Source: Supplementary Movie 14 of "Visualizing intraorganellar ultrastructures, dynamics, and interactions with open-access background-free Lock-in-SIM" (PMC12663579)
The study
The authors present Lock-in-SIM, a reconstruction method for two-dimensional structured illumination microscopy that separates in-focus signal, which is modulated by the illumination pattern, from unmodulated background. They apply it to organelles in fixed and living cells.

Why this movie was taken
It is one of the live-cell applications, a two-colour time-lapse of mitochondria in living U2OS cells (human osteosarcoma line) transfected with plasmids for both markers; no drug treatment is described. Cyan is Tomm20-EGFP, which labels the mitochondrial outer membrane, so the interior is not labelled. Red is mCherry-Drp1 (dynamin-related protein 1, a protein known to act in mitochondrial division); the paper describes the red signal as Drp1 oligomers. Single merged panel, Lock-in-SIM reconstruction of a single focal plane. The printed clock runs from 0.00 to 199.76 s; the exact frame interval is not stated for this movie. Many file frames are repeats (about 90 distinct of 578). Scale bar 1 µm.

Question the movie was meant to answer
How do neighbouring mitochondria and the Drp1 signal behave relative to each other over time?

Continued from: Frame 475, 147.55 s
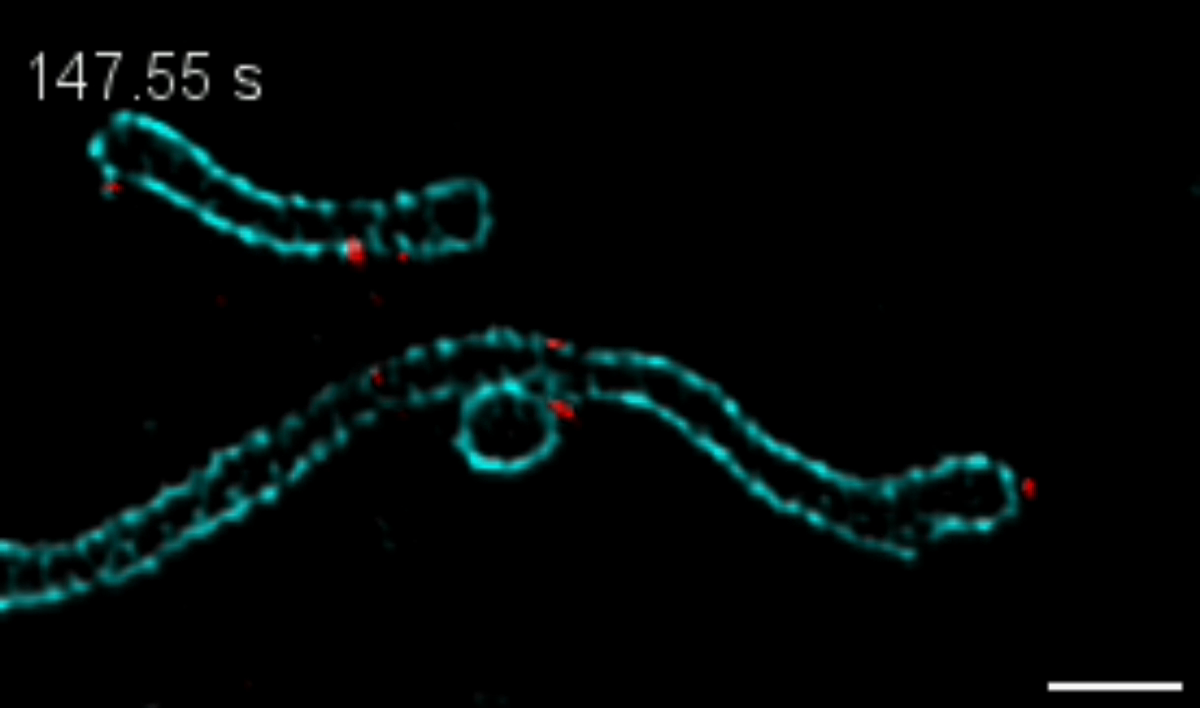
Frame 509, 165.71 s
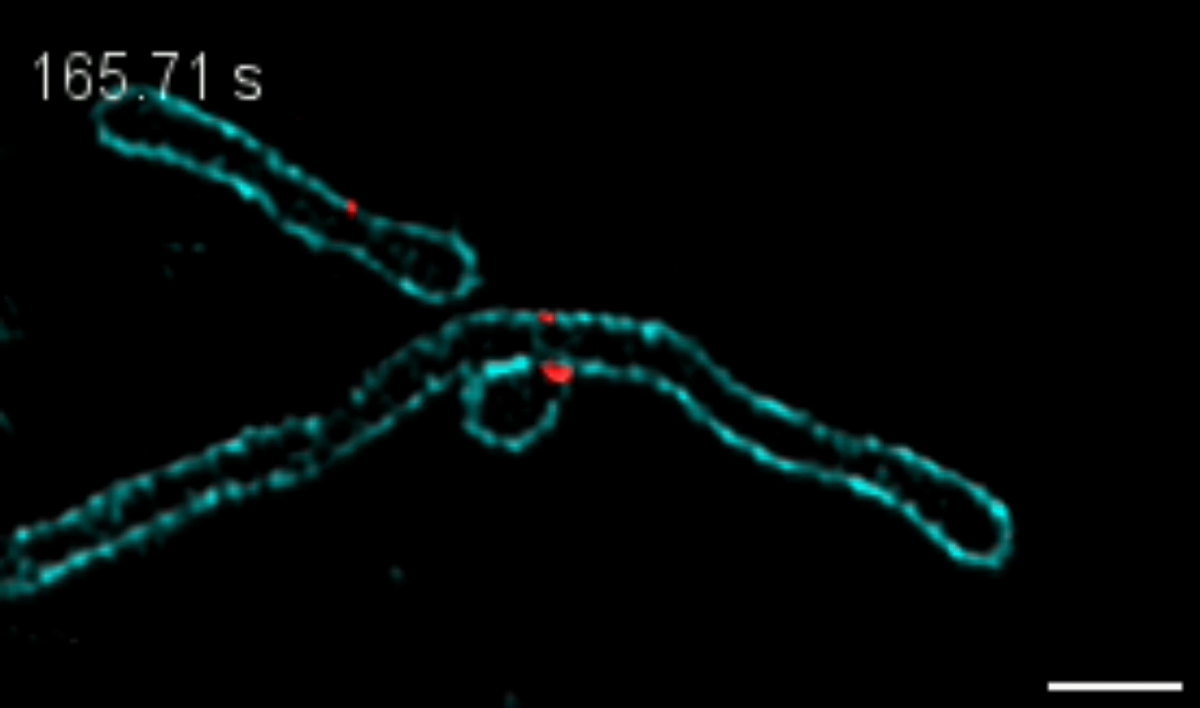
Drp1 is now engaging the pod–long arm join from both sides, beside the round body. Its opposite-wall spot fades, but both spots are strong at 156.6 and 158.9 s, and a smaller partner remains at 165.7 s, so the pairing no longer rests on one time point. A partial collar is plausible. The walls stay about 0.4 µm apart and run past the spots with only faint membrane between, so division is not shown.

On the upper arm, Drp1 flanks both walls at 149.8 s, then lies on the outside of a sharp bend farther from the end by 156.6 s. This weakens my idea that it was moving toward the waist. The arm pinches strongly at 161.2 s without obvious Drp1 there; specks appear on one wall behind the waist at 163.4 s, and a spot lies close to it at 165.7 s, when the walls are apart again. Mechanical narrowing may thus precede recruitment. The bulbous end swings back toward the second mitochondrion but remains separate.

At the old neck, a one-wall cluster peaks at 158.9 s and vanishes by 161.2 s without clear fission. The long arm straightens after losing its tip Drp1.

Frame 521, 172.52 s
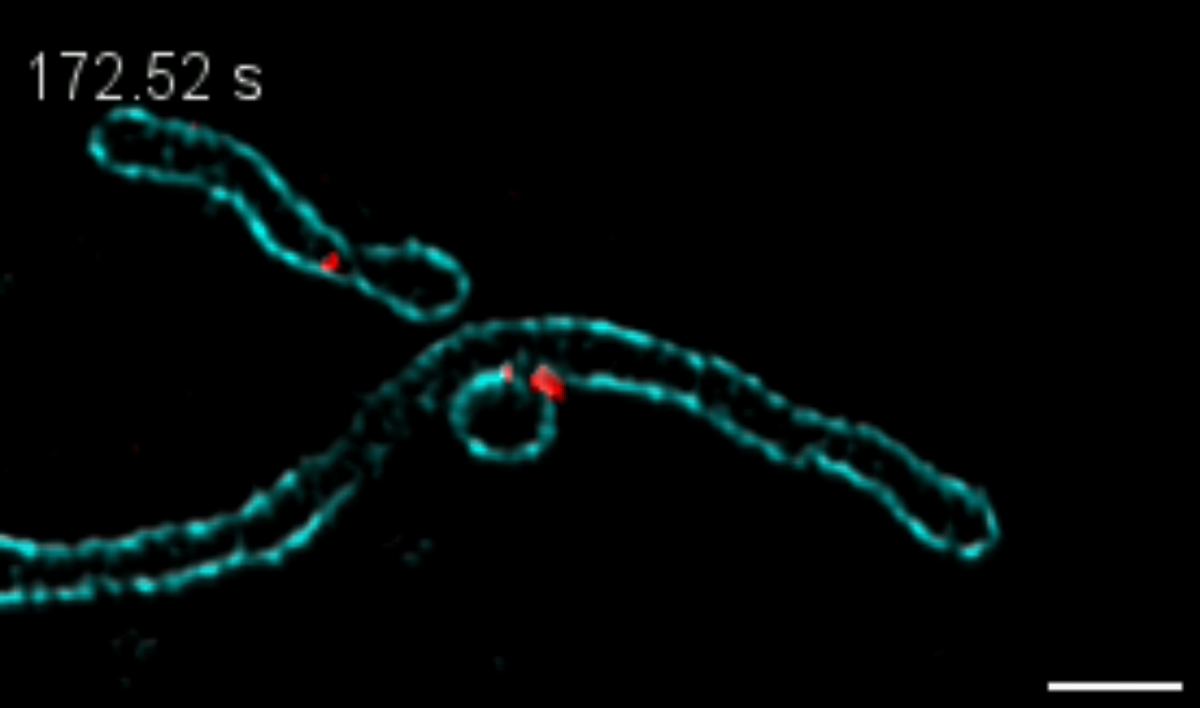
The separated upper arm is now strongly constricted near its end, with Drp1 close by. At 168.0 s one Drp1 spot sits right at the waist and another behind it on the same wall; by 170.3 s they are replaced by one larger cluster just behind the waist, with a speck on the opposite side. By 172.5 s the main cluster lies on that opposite wall, and the waist about 0.2 µm ahead of it has closed from roughly 0.3 µm until the walls almost touch. This fits Drp1 joining a mechanically pre-narrowed site. The switch of walls could be movement around the tubule or disassembly and fresh assembly; in other U2OS cells Drp1 oligomers spiral around tubules and stall at pre-constricted sites (PMC13364638). One wall still runs into the bulb, so fission is not shown, and earlier pinches here reopened.

At the pod–long arm join, the partial collar comes apart: the far-wall spot, strong at 168.0 s, fades and is gone by 172.5 s, leaving that wall continuous. Drp1 stays at the round body, now as two spots along the contact.

The second mitochondrion curves, and its old neck region becomes faint and broken without obvious Drp1, probably through focus or strain.

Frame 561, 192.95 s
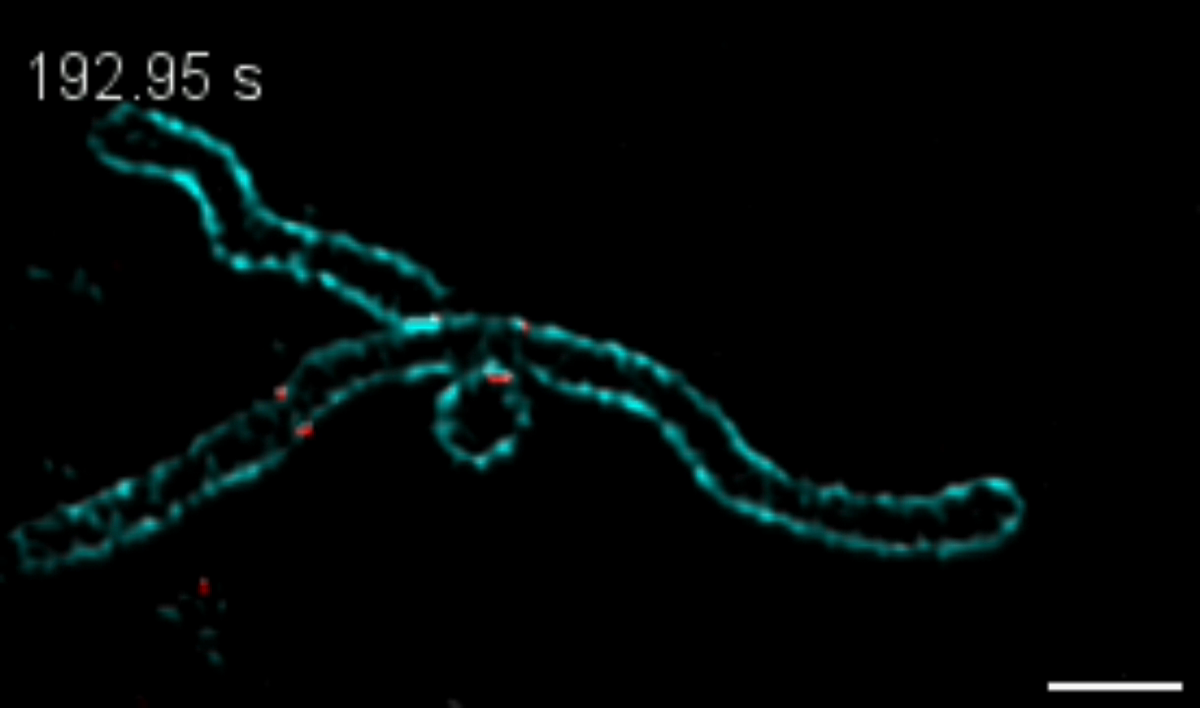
The upper arm's constriction relaxes, and the arm docks again with the mitochondrion it left. By 174.8 s its waist has reopened and the nearby Drp1 is gone, so even that near-closure was reversible. The end reaches the second mitochondrion by 181.6 s, and a Tomm20-rich interface persists there through 193 s. Drp1 joins this new contact: a spot lies on the arm's end at 186.1 s, and Drp1 overlaps the interface itself at 190.7 and 193 s. Drp1 thus marks renewed contact as well as separation. The arm's end wall looks open from 188.4 s, which could mean early outer-membrane fusion or a tilted end leaving focus. The tubule's upper wall still runs beneath it, favouring tethering for now.

At the pod–long arm join, Drp1 pairs on opposite walls again from 177 to 188 s, its longest pairing there, spreading into a patch on the upper wall at 188.4 s before it shrinks. Faint membrane crosses the tubule by 193 s and its lower wall is interrupted at the round body, but the upper wall continues, so division is not shown.

Near the old neck, Drp1 appears on one wall at 183.9 s, is on the other from 186.1 s, and flanks both by 193 s, about 0.3 µm apart: probably another partial collar at a preferred site. The long arm's tip curves without obvious Drp1.

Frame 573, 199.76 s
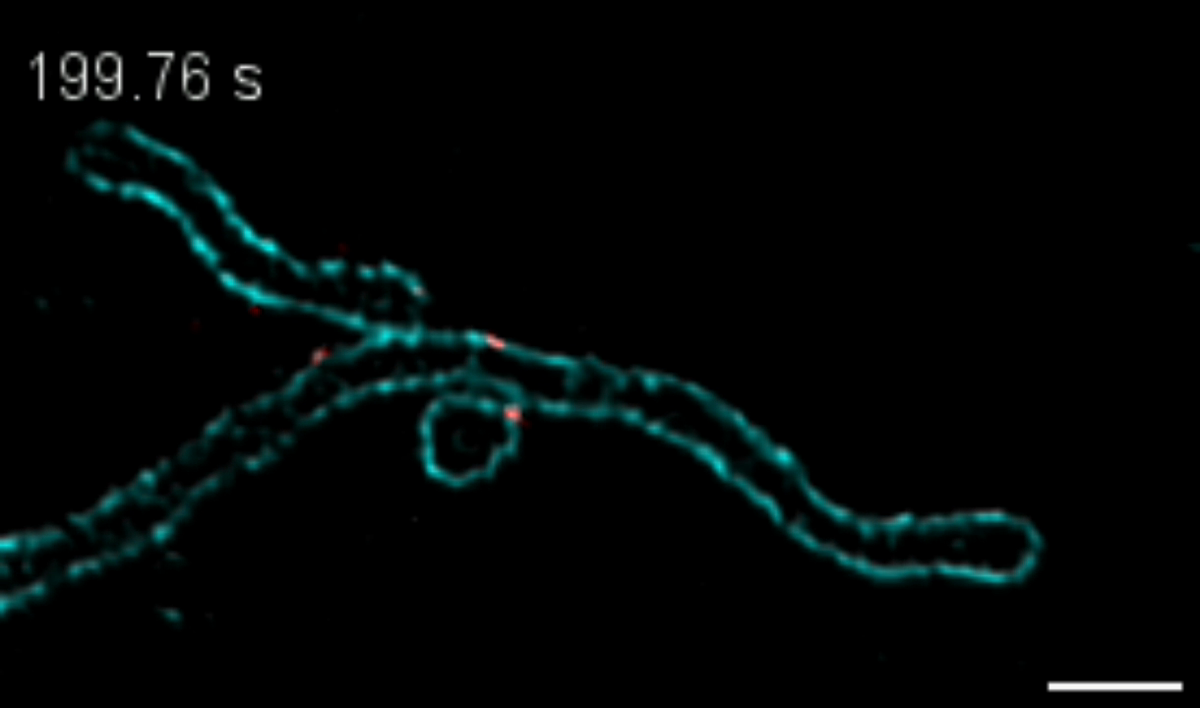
The upper arm ends the movie docked on the second mitochondrion, not visibly fused with it. Its end wall reappears as a closed curve at 195.2 and 197.5 s, so the opening I raised as possible early fusion was probably tilt or focus. The end wall is faint again by 199.8 s, but outer membrane still lies between the two interiors. The arm's elbow sharpens, then straightens within about 2 s while the contact holds, as expected of a tether under cytoskeletal strain.

Near the old neck, Drp1 concentrates on the upper wall, then the lower, then the upper again as its partner disappears, so that partial collar also failed to divide the tubule. At the pod–long arm join, Drp1 again occupies both sides by 197.5 s. The lower wall, interrupted at 193 s, now runs past the round body, which argues against division there.

Overall, this plane shows one well-supported separation, one probable fusion, and many Drp1 assemblies that dissolved or moved without scission.

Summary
Mitochondria are reshaped by cytoskeletal force, fission and fusion. Drp1 moves between the cytosol and the outer membrane, where its oligomers can encircle and constrict a tubule. Here two arms met beside a round body and the tip (pod) of a second mitochondrion. Drp1 persisted at the junction from 0 s and split into two clusters by 45–50 s. Drp1 also sat on the upper arm's lower wall (39–48 s), then at the pod–arm contact (50–61 s), then on that arm wall again (64–66 s). It flanked the arm's end, closed into a bar about 0.37 µm long (70–79 s) and compacted to 0.23 µm by 86 s. Between 88.5 and 90.8 s Drp1 disappeared and the upper arm came away with a closed end, probably completing fission. The pod and long arm joined into one continuous outline, lastingly from about 102 s, so they probably fused. The second mitochondrion's neck assembled Drp1 repeatedly without dividing. The upper arm returned by 181.6 s and stayed docked, with Drp1 at the contact at 191–193 s but no visible fusion.

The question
The movie answers this partly. Neighbouring mitochondria touch, separate and join, while Drp1 collects at contacts, necks and tips. Most assemblies dissolve or shift without division, as in other U2OS cells, where only about 6% of strong Drp1 clusters led to fission within 10 min (PMC4755738). The clearest link between Drp1 and separation is the bar at the upper arm's tapered end, which contracts, then vanishes as a gap opens at 90.8 s; the arm is clearly separate at 138.5 s. The authors' claim that a neighbour delivers Drp1 for fission is compatible with the cluster that slides continuously from the contact onto the arm at about 40 nm per second (56.8–65.8 s). It is not proven: the arm already carried Drp1 on that wall before the contact did, the membranes were moving too, and sampling every 2.3 s cannot show where the contact's Drp1 came from. Release of an already divided, tethered end also remains possible.

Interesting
1. The second mitochondrion's neck re-engages Drp1 repeatedly (for example 34, 70, 104 and 116 s) without dividing. A landmark, perhaps an ER contact, may recruit Drp1 while a later step fails. The recurrence is well supported, the cause a guess; the site also drifts, lying about 1.0–1.5 µm from the round body. Overexpressed, tagged Drp1 may add to the failures, since a GFP tag alters Drp1 disassembly (PMC7479153). Imaging ER and actin in 3D with endogenously tagged Drp1, and a GTPase-defective form, would test it.

2. The upper arm pinches before Drp1 is obvious at the waist (20.4 s, with a Drp1 spot at the break by 22.7 s; 161.2 s, with Drp1 nearby from 163.4 s), and even a near-closure with Drp1 nearby at 172.5 s reopens by 174.8 s. Mechanical strain may narrow tubules before Drp1 arrives, as force applied to mitochondria recruits the fission machinery in other cells (PMC5679753). I am moderately sure; focus or unlabelled endogenous Drp1 could mislead. Faster volumetric imaging of endogenously tagged Drp1, with acute microtubule or actin disruption, would help.

3. The long arm apparently joins the pod where the upper arm leaves, suggesting that one junction hosts both fission and fusion. In other cells both machineries gather at shared ER-contact nodes (PMC9725753), though ER is not labelled here. Continuity is fairly convincing in this plane, but full fusion is unproven. Photoactivating a matrix marker in the pod would test content mixing; labelling mitofusin would test colocalisation.

